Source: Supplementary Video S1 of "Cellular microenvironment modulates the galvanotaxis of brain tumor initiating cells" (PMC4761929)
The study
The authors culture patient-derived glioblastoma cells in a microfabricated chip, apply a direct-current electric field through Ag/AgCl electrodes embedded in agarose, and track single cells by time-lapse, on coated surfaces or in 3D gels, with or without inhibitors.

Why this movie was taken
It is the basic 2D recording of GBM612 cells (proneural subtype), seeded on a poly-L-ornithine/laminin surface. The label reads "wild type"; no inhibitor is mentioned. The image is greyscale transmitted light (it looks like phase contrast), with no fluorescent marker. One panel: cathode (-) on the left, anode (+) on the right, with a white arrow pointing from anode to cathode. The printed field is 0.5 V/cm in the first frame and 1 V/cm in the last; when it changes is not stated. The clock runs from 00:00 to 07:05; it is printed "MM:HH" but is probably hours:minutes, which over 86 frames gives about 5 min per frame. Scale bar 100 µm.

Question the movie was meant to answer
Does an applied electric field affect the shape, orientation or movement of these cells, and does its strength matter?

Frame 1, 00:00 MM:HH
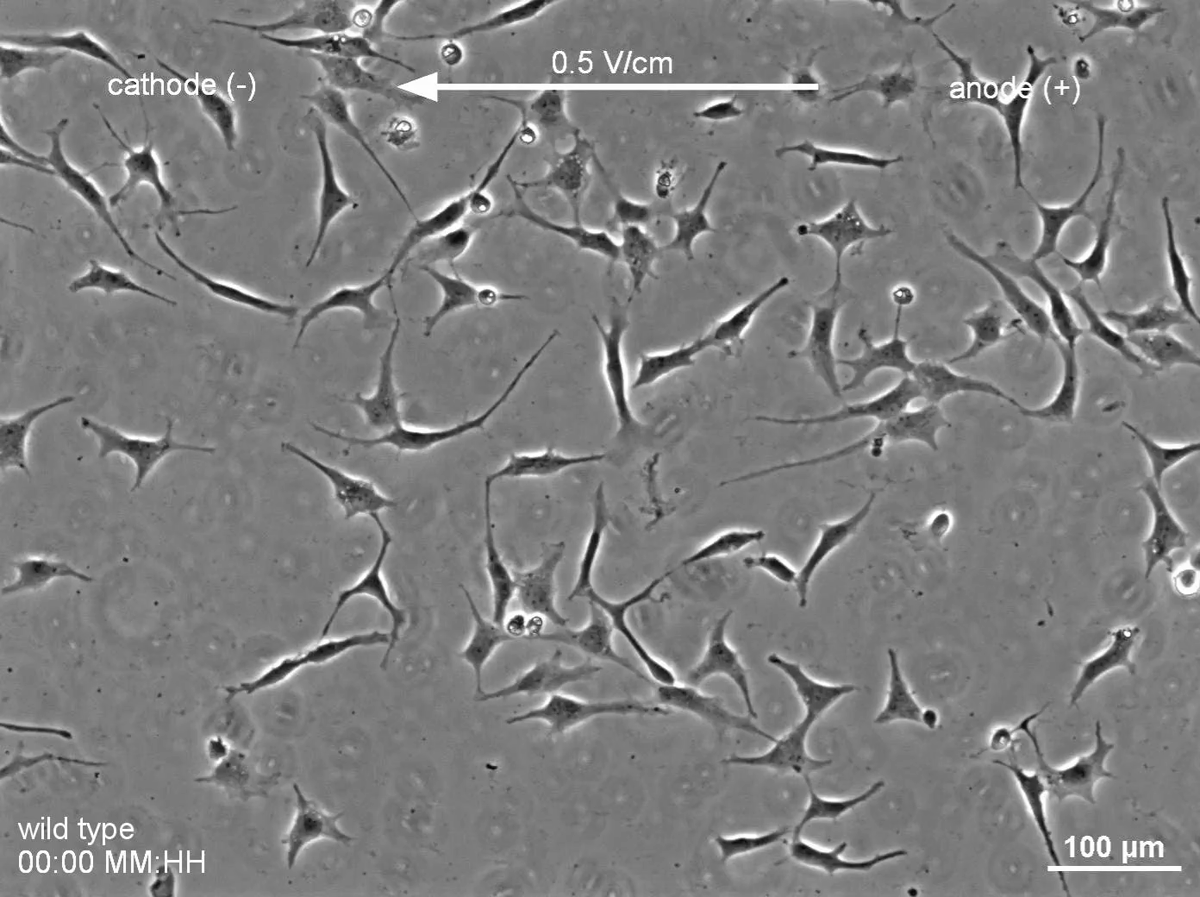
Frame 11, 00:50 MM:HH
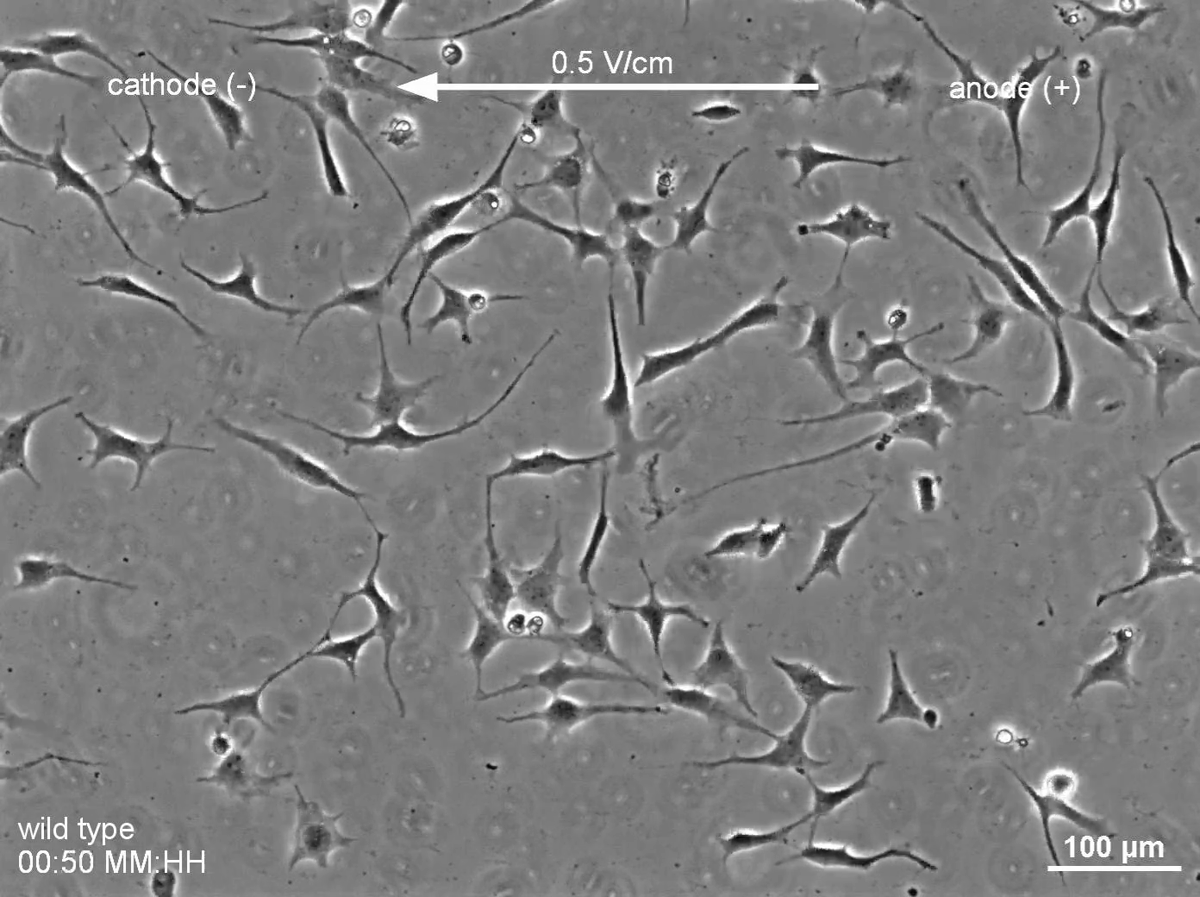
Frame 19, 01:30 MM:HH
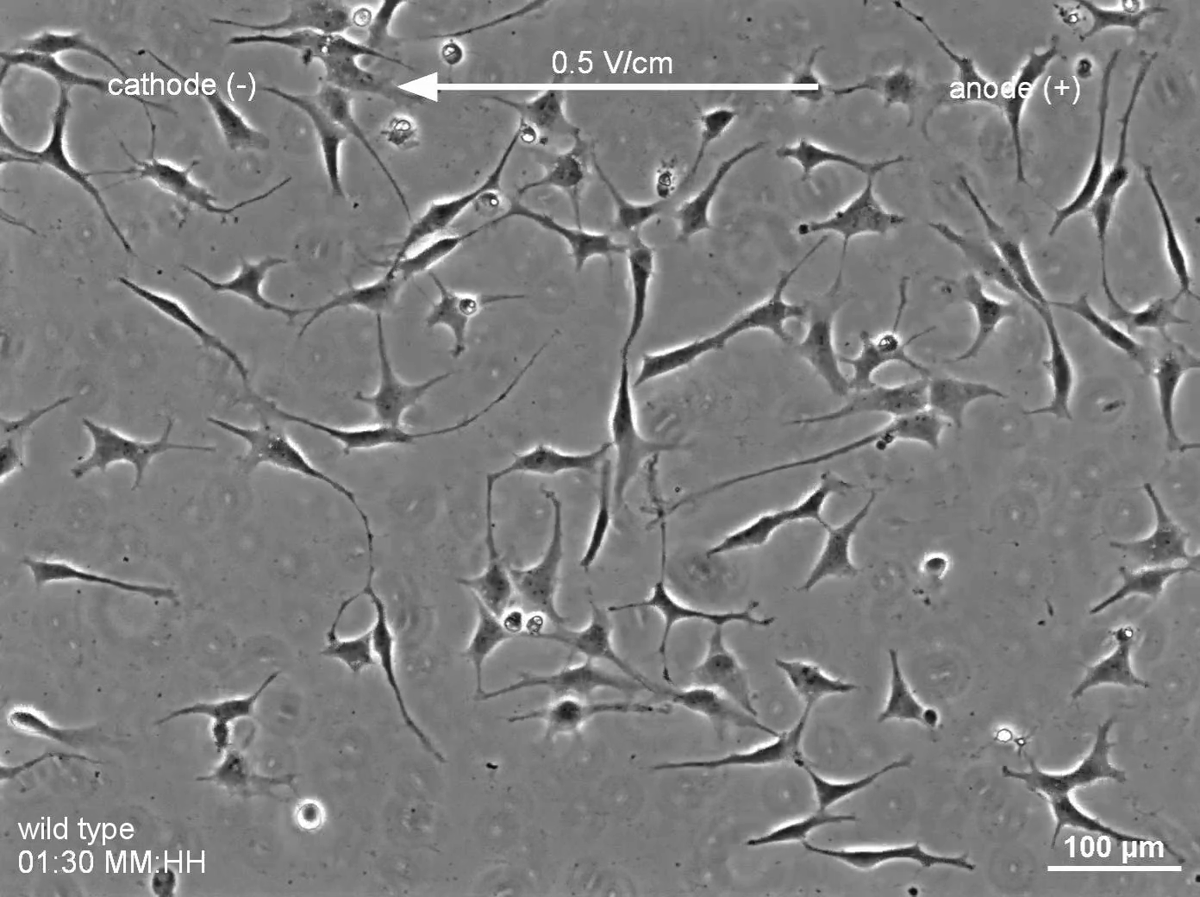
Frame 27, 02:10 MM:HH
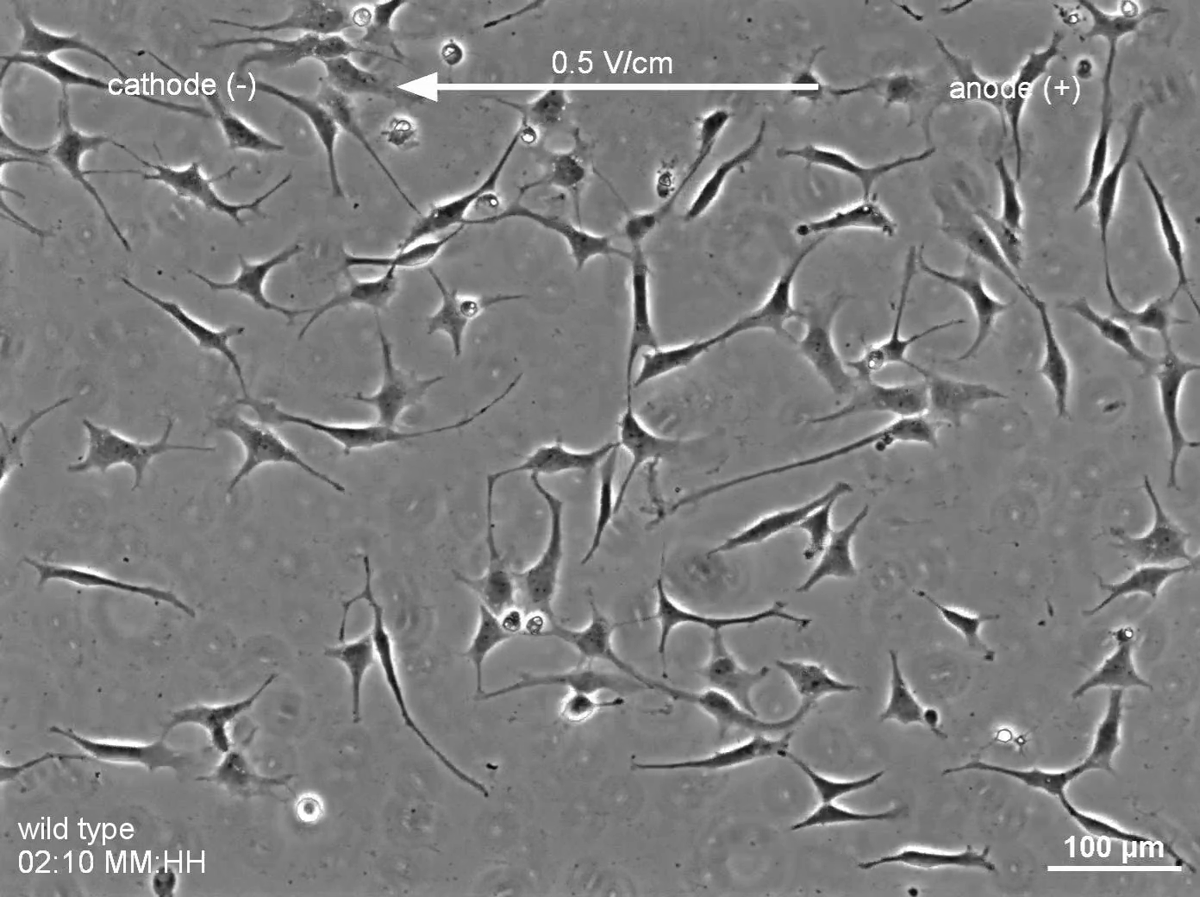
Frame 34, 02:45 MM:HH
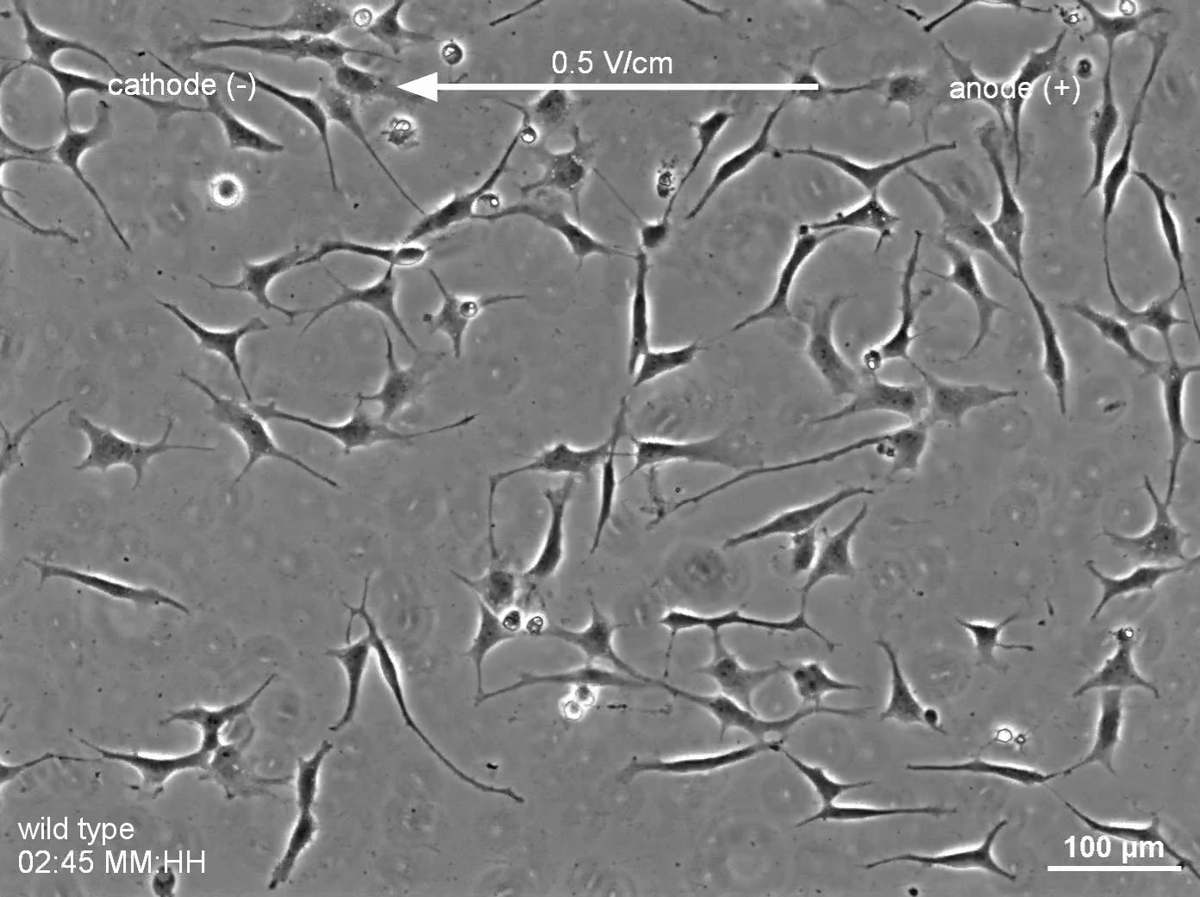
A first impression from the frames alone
A cell hauls a round granular body down its process toward the soma, then leaves it as a cap on its trailing tail. Seen in frames: the bright granular sphere starts at the end of a thin upward stalk and moves steadily toward the cell body, by roughly 50 µm between 00:00 and about 02:25 (contact-sheet estimate). Meanwhile the cell grows an arm past it in the opposite direction. From about 02:50 the soma moves away up that arm, while the sphere stays nearly fixed at the end of the thinning tail until the tail separates near the end. Inference: inward movement during outward growth resembles surface cargo carried by retrograde actin flow, or a shortening tether. The sphere may be a dead cell or a large fragment, and it ends up marking the rear. None of the notes describe it.

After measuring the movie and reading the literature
Tumor cells carry debris inward, then trail it
In one movie, two glioblastoma cells each carried a small round body, probably a dead cell, from an outstretched arm toward the cell body while the arm's tip held still or grew, and the body ended up on the tail as the cell left along that arm; five other touched bodies did not do this.

The mechanism cannot be tested in this movie: there is no actin label, death dye or drug on these cells. What can be tested is the motion, and it is real in two cells.

Glioblastoma cells crawl on laminin under 0.5, then 1 V/cm. A refractile body about 14 µm across (A) sits at the end of a thin stalk of a star-shaped cell. Against fixed marks it travels 57 µm in 145 min, about 0.40 µm/min. From frame 12 the stalk is visible beyond it; the tip holds for about 25 min, then grows outward while the body keeps moving in. A shortening tether cannot do that, though the first 40 min are open to it. The soma moves too, about 16 µm away, but the gap to the body still closes from 50 to 19 µm.

The soma then leaves along that arm and the body stays on the tail end, drifting 14 µm over frames 35-82. The first reader's ending is wrong. The tail does not break off; the body's hold beside a neighbour fails at frames 82-84, and it springs 18 µm toward the departing cell, still attached.

A second body (B) in the same movie repeats this. It moves in 17 µm while its arm tip stays at x=528-531 for 45 frames; as the arm then extends to x=585 the body crosses to the cathode side, caps the tail, and is towed 53 µm. Its approach to the soma is modest, from 25 to about 17 µm.

It is not general. Only 2 of 7 touched bodies I examined in S1 did this; the others stayed near their starting place or shifted with their cell. No full case appears in S2-S5, although in S2 a progenitor carries a body.

The best reading is bound debris carried rearward along the cell. That it is dead, lies on the surface, and is driven by actin are inferences. The speed is 5-15 times below published actin-driven transport and near the cells' own motility, which counts against ordinary fast flow.

The source paper mentions retraction of trailing processes in Video S1 but no carried bodies, in its text or five figures. Corpse gathering by astrocytes, and a neuron pulling in a dead cell, are published. What is left as new is the tail cap, in two cells. Coated beads with LifeAct, with and without blebbistatin or latrunculin, would decide the mechanism.

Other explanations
1. Shortening tether or retracting stalk. For: in A, frames 1-8, the body is at the visible stalk tip. Against: A's tip is fixed then extends from frame 12; B's tip is fixed at x=528-531 for 45 frames while the body moves in. As main cause about 7%; open for A's first 40 min.
2. The cell body moving or contracting carries the attached body with it. For: A's soma shifts about 16 µm in the same general direction; after frame 12 B's distance to the soma hardly changes. Against: A's soma-body distance still closes by 31 µm, and the arm tips do not come in. Contributes in part, likely; as sole cause about 12%.
3. Failed or incomplete engulfment. For: resembles published corpse gathering. Against: no cup or uptake is seen. It concerns purpose, not engine; about 30% as context.
4. Body stuck to the dish and the cell slides past. Against: A moves 57 µm against fixed marks. It fits A in frames 35-82. Sole cause under 5%.
5. Electrophoresis or flow. Against: A moves mostly across the field (dx -24, dy +52 µm), B is later towed the other way along it, free debris is still. Under 3%.
6. The cell's own bleb or vacuole. For: phase contrast cannot exclude it. Against: it resembles loose debris. About 10%.
7. Stage drift: excluded.

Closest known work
Nearest: PMC3312890 (opened). In injured neural cultures astrocytes gather corpses; Video S1 legend: the astrocyte struggles to bring corpses closer to its body; Video S5 legend: a neuron adheres to a dead cell via a process and pulls it toward the cell body. Same: neural cells in 2D bring corpse-sized bodies inward. Differs: no migrating tumor cells, and engulfment is shown there. Left as new: only that in two glioblastoma cells the body continues to the rear and becomes a tail cap, one of them towed.
PMC2518865 (opened): HPV carried along actin protrusions at 2.2 µm/min with actin flow. Same direction; 55 nm cargo, drug-tested, over 5 times faster.
PMC5299216 (opened): bead on a lamellipodium moves rearward at 46.6 nm/s with actin. Same direction; fibroblast, 1 µm beads, about 7 times faster or more.
Other searches (glioma engulfment, tail accumulation of beads, dragged corpses) gave no closer title or abstract; those hits were not opened.

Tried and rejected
Tether shortening: rejected for A after frame 12 and for B through frame 45 by arm-tip positions. Field-driven drift: rejected by direction and still debris. Tail separation: rejected; the anchor fails and the tail stays attached. Generality: not supported; 5 of 7 touched bodies examined in S1 did not follow the sequence. Soma-relative tracking through the tail-cap stage: attempted, failed after A frame 25 and by B frame 52. Automatic detection as a survey: recovers A's run but splits B, so it can miss moving bodies. Actin flow itself was not measurable.

